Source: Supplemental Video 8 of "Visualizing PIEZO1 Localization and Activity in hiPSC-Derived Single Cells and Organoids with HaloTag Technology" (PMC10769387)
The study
The authors fused HaloTag to the C-terminus of endogenous PIEZO1, a mechanically activated, calcium-permeable channel, in human induced pluripotent stem cells (WTC-11), to image the channel's location and activity in derived cells and organoids.

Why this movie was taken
To record the signal at a single punctum chosen as stationary in a live endothelial cell, probably treated with 2 µM Yoda1, a chemical PIEZO1 agonist. The label is JF646-BAPTA HaloTag ligand, which is brighter when calcium near it rises. Left: TIRF image in grey; the green dot is the trajectory centroid and the green box the 3x3 pixel region measured. Right: intensity in that box (camera units) against time, drawn as the movie plays. Acquired at 200 fps; printed clock 0.00 to 9.98 s. Scale bar 300 nm.

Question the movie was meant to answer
How does the fluorescence at one PIEZO1-HaloTag punctum behave over time?

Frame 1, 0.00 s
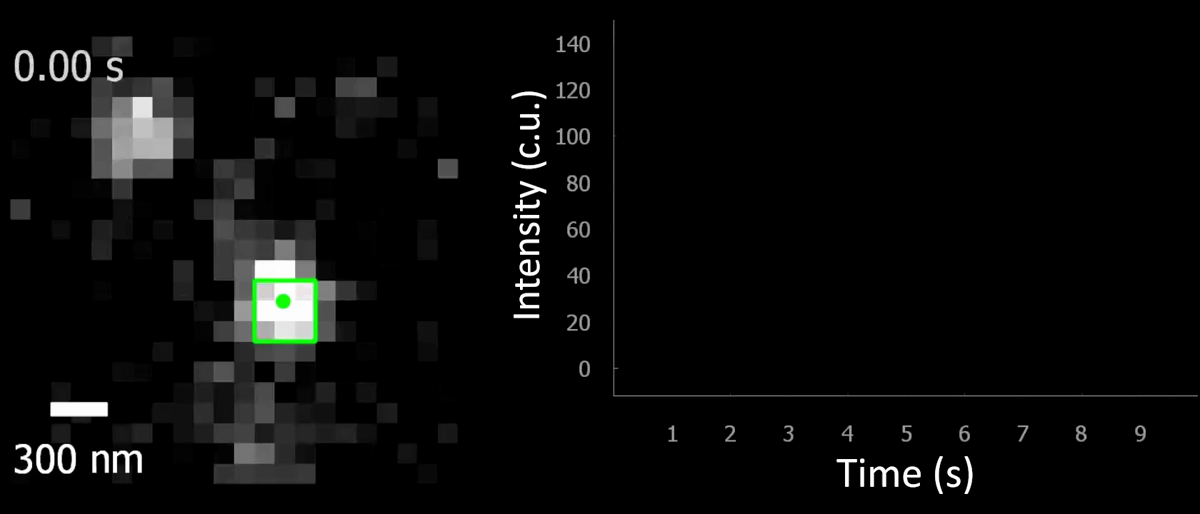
PIEZO1 sits in the endothelial cell's plasma membrane as a three-subunit channel whose curved blades flatten under membrane tension, opening a central pore that lets calcium and other cations in. In endothelium this converts forces such as blood flow into calcium signals. Here each tagged subunit carries HaloTag on its C-terminus, on the cytosolic side near the pore, so the bound JF646-BAPTA lies where entering calcium is most concentrated. Local calcium should rise and collapse within milliseconds as a pore opens and closes, but the dye is slower: on another calcium channel, Orai1, it took about 30 ms to lose its calcium and kept 20-50% of its brightness without calcium (PMC13192893). Yoda1, if present as the background suggests, favours the open state and can partly activate PIEZO1 without added force (PMC4456433).

At the start, the chosen punctum is already bright, so its dye is probably calcium-bound and at least one channel there may be open. A dimmer punctum lies about 1 µm away in the same basal membrane, and may hold channels with less calcium nearby or less dye. Both spots are about as wide as the diffraction limit, so neither reveals how many channels it contains. One bright frame cannot separate channel opening from a constant signal. Later falls would need care, because this dye also blinks: a closing channel should dim over tens of milliseconds to a residual glow, whereas a blinking or bleached dye goes fully dark almost at once.

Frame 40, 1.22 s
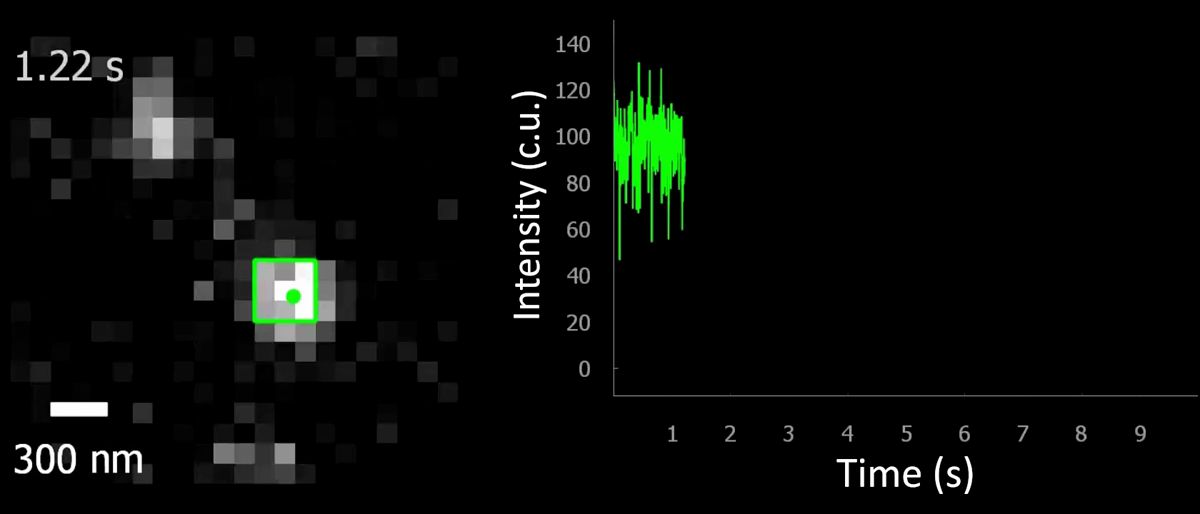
The channel or channels at this punctum may have stayed mostly active for the whole interval, keeping the JF646-BAPTA largely calcium-bound: the signal holds near 95-100 units and never approaches zero. In other work, PIEZO1 inactivated with a time constant of about 17 ms under a sustained poke, and Yoda1 slowed this (PMC4456433), so a signal lasting over a second would fit the drug prolonging opening. Dye that is bright without local calcium entry could also give this plateau.

A few very brief dips, to about 47-60 units, recover at once. They could be one of several dyes blinking off, photon noise, or slight spot movement within the small measured region. Channel closure fits less well, because this dye needs tens of milliseconds to release calcium (PMC13192893). No long dim state has appeared to settle this.

The punctum stays within roughly 100 nm, so its PIEZO1 is probably confined in the membrane; other work also finds an immobile PIEZO1 population beside a mobile one (PMC12820997). The neighbouring punctum flickers too, dipping to under half its brightness near 0.35 s and recovering by the next displayed frame while this one stays bright. Its frame-to-frame changes do not follow this punctum's, which argues against a shared, cell-wide calcium change driving both.

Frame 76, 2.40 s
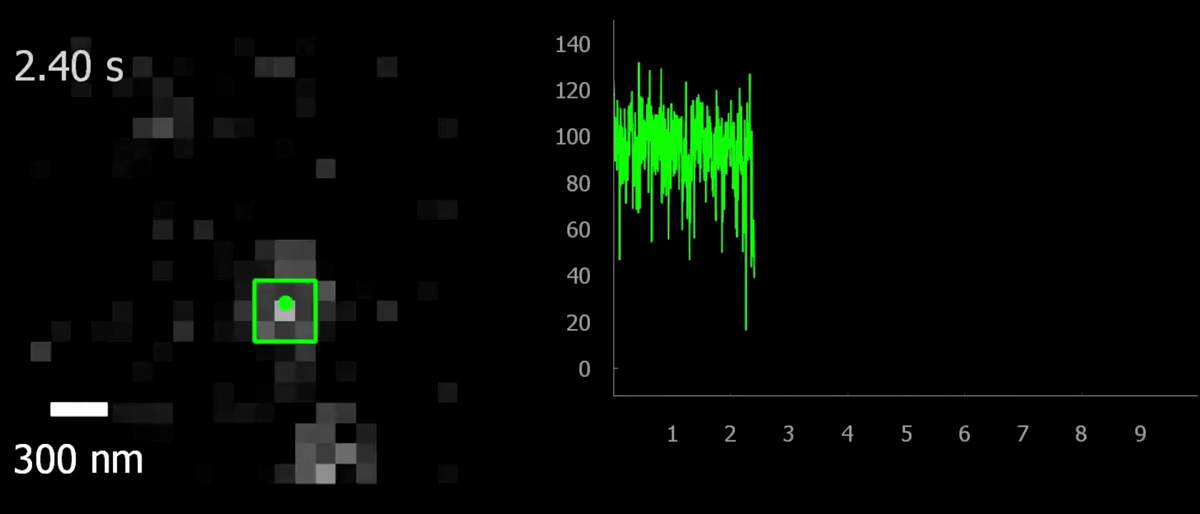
The punctum has begun to lose signal, after staying near 95 units for more than 2 s. Near 2.26 s it plunges to about 17 units and is fully bright again about 0.03 s later, peaking above 120, then falls to about 40 at 2.4 s. The recovery rules out permanent bleaching for that first deep dip. It is also hard to explain by channels closing, because calcium-free JF646-BAPTA should dim over tens of milliseconds and keep 20-50% of its brightness (PMC13192893). Most of the dye blinking off together fits the speed and depth better; the spot itself went dim, so a misplaced measured region is not the cause.

At 2.40 s the punctum is dim but in place, so the channel has not obviously moved away. Another punctum farther along the membrane remains visible, which argues against a general loss of focus. The neighbour had stepped down to about two-thirds of its brightness near 1.84 s while this one stayed bright, again suggesting local control; at 2.40 s, however, it dims sharply too. Whether the present drop is a closure, a long dark period of one dye or bleaching depends on recovery.

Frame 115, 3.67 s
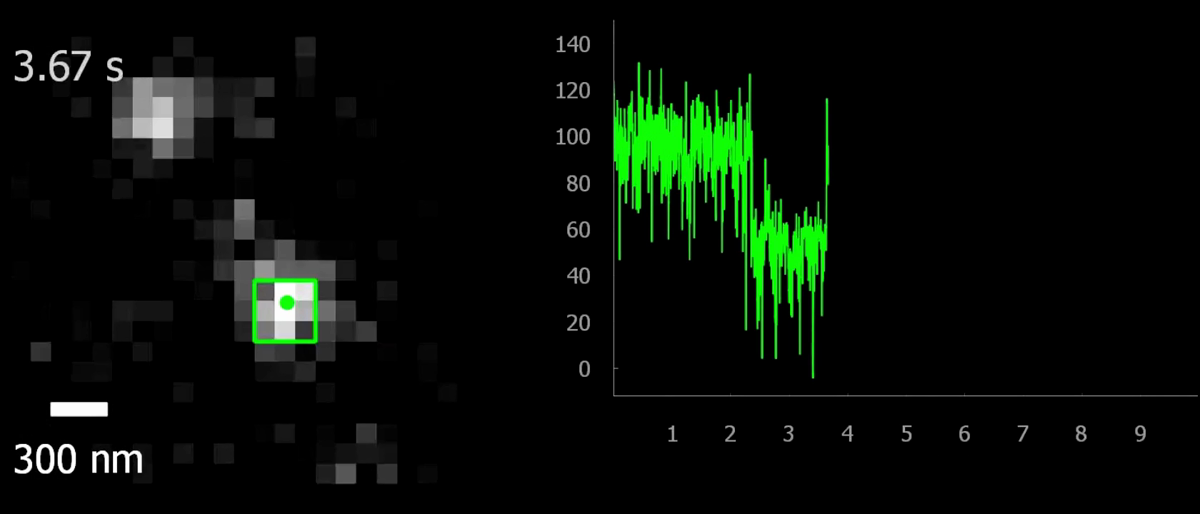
The punctum settled into a half-bright state for just over 1 s, then abruptly recovered. After the drop near 2.35 s its signal held near 50 units, about half the earlier 95, apart from a short return to about 75-90 near 2.6 s, before jumping to about 117 near 3.65 s. Several dips within this state, such as those near 2.75, 3.18 and 3.40 s, reach about zero and recover within a few hundredths of a second.

One explanation is two signal sources sharing this diffraction-limited spot, one off for about a second while the other stayed mostly on. The full-depth dips look more like blinking of a single remaining dye than channel closure, since dye that merely lost calcium should fade over tens of milliseconds and keep 20-50% of its light (PMC13192893). The same residual glow means that the half-bright level could be a closed channel with calcium-free dye, but that would not explain the dips to zero without blinking as well. The recovery argues against permanent bleaching. The dim spot stays centred within about 20 nm of the bright one, so the channel probably did not leave and return.

The neighbour faded further by 2.8 s and was bright again from about 2.86 s while this punctum stayed low, again favouring local control.

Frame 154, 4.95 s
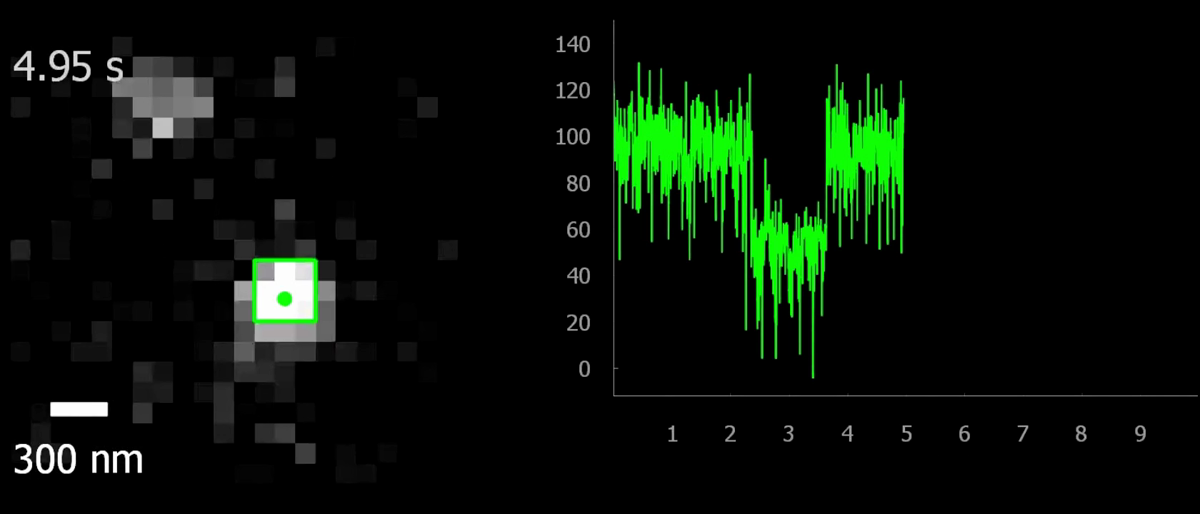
The punctum returned to its high state and stayed there, so the second-long low period was a reversible excursion. The signal rose from about 50 to near 100 units within a few hundredths of a second around 3.65 s, then held near 93-95, nearly matching the first 2 s. This return argues against net bleaching at the punctum and against slow calcium accumulation in the cell, which should not switch so abruptly.

The dips add a clue: from the high level they now stop near 50, the level of the low state, whereas dips from the low state reached about zero. Two similar signal sources, each falling briefly and separately, would give this pattern. Two JF646-BAPTA dyes that blink independently, on one PIEZO1 or on adjacent ones, are the simplest candidates, because each contribution vanishes completely and quickly. Two channels held mostly open by Yoda1, if it is present, could also give two levels, but their closures should leave some calcium-free glow. A second labelled channel leaving the spot and returning is less likely, since the spot's centre barely moves and the punctum remains confined.

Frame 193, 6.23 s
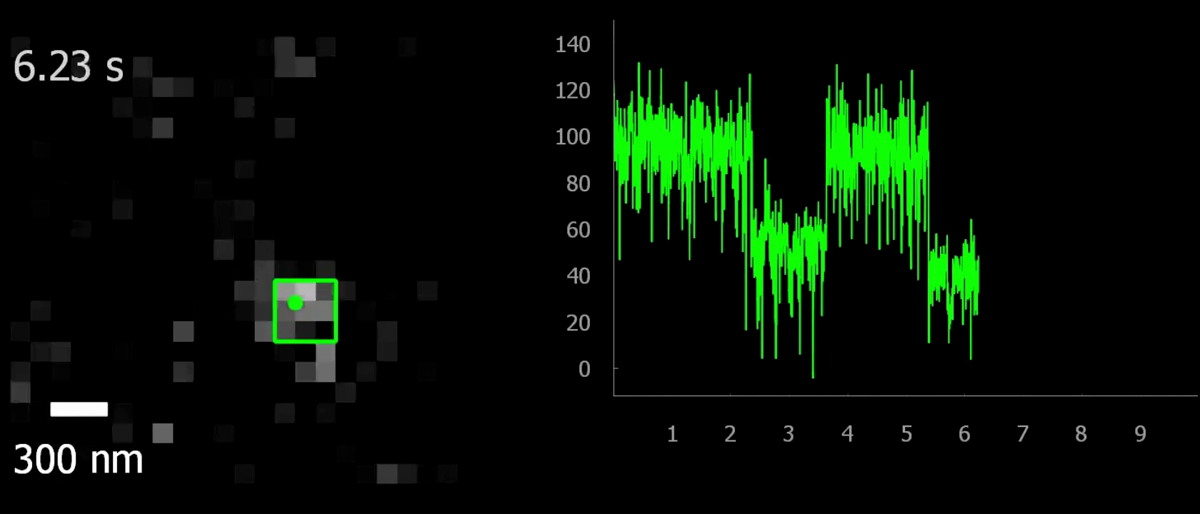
The punctum returned to its low state. Its signal fell from about 95 to near 10 units at about 5.38 s, leaving the spot almost dark, then settled within a few frames around 40. A second excursion of this kind, with a brief dip to about 5 near 6.1 s, supports two signal sources: both probably went dark for a moment and only one came back. They could be two dyes on one channel, or dyes on two channels. The drop of over 90% within about 0.03 s is too fast and deep for calcium simply leaving the dye. The level is below the earlier 50, and the whole spot is dimmer, so an off-centre measured region does not explain it; a different, weaker source may now be the one left on. The longer dip near 5.75 s is less reliable, because the tracked centre jumped by up to about 400 nm while the spot stayed lit.

The neighbour stayed bright until about 5.36 s, then fell to about 15% in the same 0.03 s step, and it has stayed faint. Signal between puncta did not change at that moment, so a sudden loss of focus is unlikely. A local shared change in the membrane or chance coincidence remain possible; the earlier independent changes favour chance. Bleaching of one source is not excluded until the high level returns.

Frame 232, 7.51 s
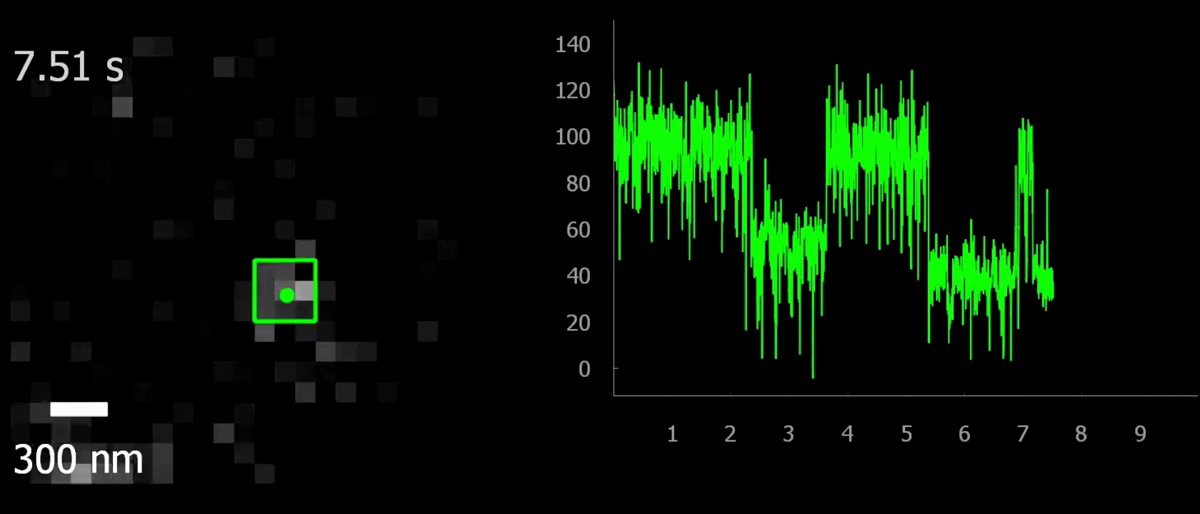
The punctum remained mostly in its low state but returned to full signal for only about 0.3 s. After roughly 1.5 s near 40 units, the signal spiked near 6.87 s, dropped briefly to about 20, then held near 90-100 until about 7.17 s, apart from a dip to about 40 near 7.05 s, before falling back to 40. A further spike to about 78 units came at 7.4 s. These recoveries show that the second source had not permanently bleached at 5.4 s. High states of about 2.3, 1.7 and now 0.3 s suggest random switching. Channel gating could do this, but single JF646-BAPTA dyes in intact cells also switch with bright periods of about 0.2 and 1 s and dark periods of about 0.16 and 0.65 s (PMC13192893), so the durations alone cannot identify gating.

The low level is about 40 now but was 50 in the first excursion, and the whole spot is about a third dimmer, while the high level is nearly unchanged. Two slightly unequal sources, with a different one off each time, would fit: their signals would add to roughly 90. The two low-state spots share a centre within about 20 nm, so the sources must lie very close together.

The neighbour stayed faint throughout and grew fainter still near 6.7 s; it did not follow this punctum's return to full signal, which again favours local control.

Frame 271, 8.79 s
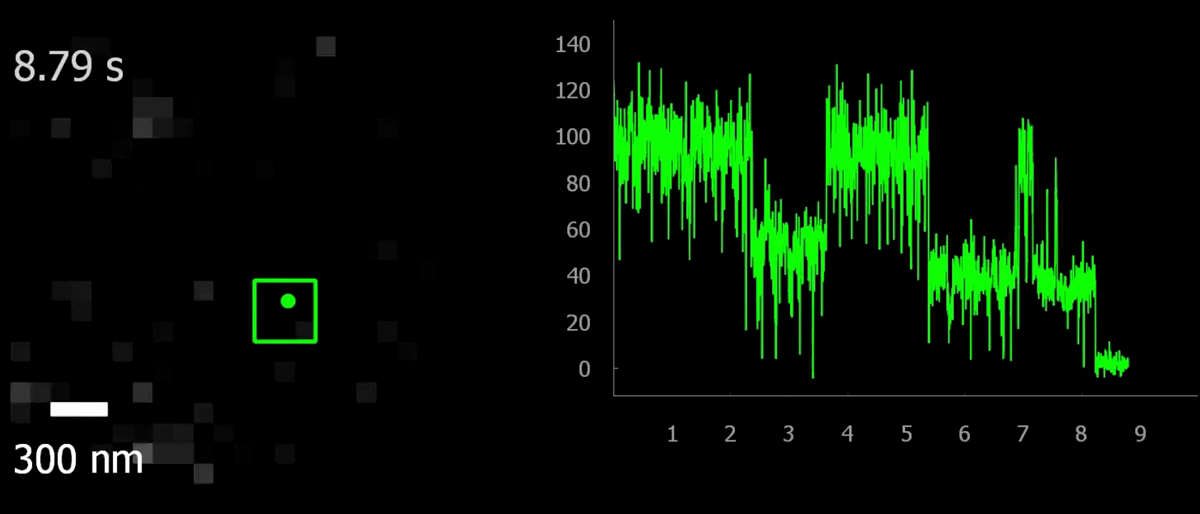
The remaining signal source switched off, giving the first sustained dark state at this punctum. The low state continued near 35-40 units, with one brief spike to about 90 near 7.55 s that may be a momentary return of the second source. At about 8.2 s the signal fell in one abrupt step to about 2-3 units, where it has stayed for over half a second. Earlier drops this deep recovered almost at once.

The trace now shows three levels, near 0, 40 and 95, which strengthens the case for two sources. The low state was clearly real signal, since fluctuations shrink sharply once it is lost.

Closure of the last active PIEZO1 would not by itself explain a step this complete. Calcium-free JF646-BAPTA still gives 20-50% of its full light in other work (PMC13192893), yet the spot is now no brighter than the membrane around it. Bleaching of one last dye, or a long blink, fits better, and PIEZO1 may still be there unseen. Departure of the channel is possible but less likely for a spot that had stayed in place. The rest of the field has also faded gradually since the start, as expected if dye is bleaching. A return of signal would exclude permanent bleaching of every source.

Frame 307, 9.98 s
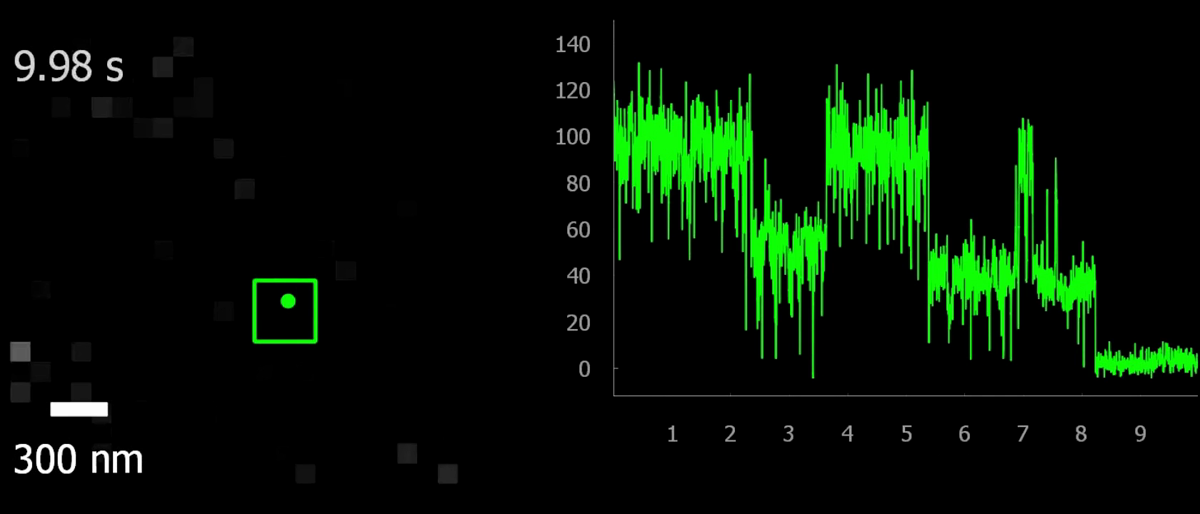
The punctum stayed dark to the end, with no recovery in about 1.75 s since the drop at 8.2 s. The measured spot rises only from about 3 to 4 units after 9.3 s, far below the 40-unit state. This is probably a little background from nearby dye or calcium, not an opening. The spot stays indistinguishable from the membrane around it, and only very faint signal is left elsewhere in this small field, which has faded steadily since the start.

Two sources that had each been on for much of the record would rarely both stay off this long by their earlier switching. Bleaching of the last dyes is therefore the likeliest reading, and fits the gradual loss of signal around them. A long blink or departure of the channel remains possible. Closure of PIEZO1 with its dyes intact is less likely, because calcium-free dye should still glow at 20-50% of full brightness (PMC13192893). The channel itself may still be in place and working, only unlabelled. With no spot left to localise, confinement cannot be tested either.

Overall, the punctum switched abruptly and repeatedly among roughly 95, 35-50 and 0 units. These steps resemble single-channel gating, but their speed and full depth fit blinking and bleaching of one or two dyes better, so gating is not established.

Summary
PIEZO1 is a trimeric channel that opens under membrane tension and admits calcium. JF646-BAPTA on its cytosolic C-termini brightens in that calcium, so a punctum can report local channel activity. Yoda1, probably present, would favour opening. The dye also blinks, and keeps 20-50% of its brightness without calcium (PMC13192893), so not every fall is a closure.

This endothelial punctum began in a high state near 95 units, with brief dips, and held it until about 2.35 s. It then stayed near 50, apart from a short rise near 2.6 s, until about 3.65 s, returned to about 95 until 5.38 s, and fell to about 40. The high state came back for only about 0.3 s, around 6.9-7.2 s, followed by spikes near 7.4 and 7.55 s. At about 8.2 s the signal dropped in one step to near zero and stayed there to the end.

The punctum stayed within about 100 nm while visible, apart from brief tracking errors when it was dim, so PIEZO1 was probably confined. Abrupt, reversible steps suggest two signal sources very close together. The final loss is most likely bleaching, since the surrounding field also faded steadily; a long blink or departure is possible.

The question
The fluorescence flickers within, and switches abruptly between, levels near 95, 35-50 and 0 units, rather than staying constant or fading gradually. The movie answers this descriptive question clearly for one punctum. The completed trace at 9.98 s shows every transition; 0.00 and 4.95 s show the bright spot, 2.40 and 7.51 s the dim one, and 9.98 s its absence.

Whether these changes are PIEZO1 gating is not answered. Recovery to 95 excludes permanent bleaching for the earlier drops, but the falls to background within about 0.03 s are faster and deeper than calcium leaving the dye should be, and later work considers such signals consistent with blinking of single dyes on PIEZO1 (PMC13192893). The study's wider-field movie shows about three times more bright puncta in the Yoda1-treated cell than in the untreated one, and fewer in the knockout. This supports a signal that depends on PIEZO1 and its activity, but it compares single cells and does not test the fast steps. There is no calcium-insensitive dye or calcium-free comparison.

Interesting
1. The intermediate level is near half the high level, and dips from each level fall by about one such step. I am fairly confident in two sources; two dyes on one trimer is the simplest identity, two channels the alternative, and a closed channel's residual glow a third. Counting bleaching steps, and repeating with a calcium-insensitive HaloTag dye or without external calcium, would test this.

2. The low state was near 50 first and 40 later, while the high state barely changed. The whole spot was about a third dimmer the second time, so an off-centre measured region is not the cause. Two unequal sources within about 20 nm may have alternated; confidence is moderate. Fitting hidden Markov models to raw data from many puncta would help.

3. The neighbouring punctum brightened and dimmed mostly independently, yet it fell in the same 0.03 s step as this one at 5.38 s and did not recover. The signal between them did not change then, so a focus shift is unlikely. Independent switching or bleaching with a chance coincidence is my moderate-confidence reading. Cross-correlating many pairs against distance, with a membrane marker and controlled stretch, would test this.

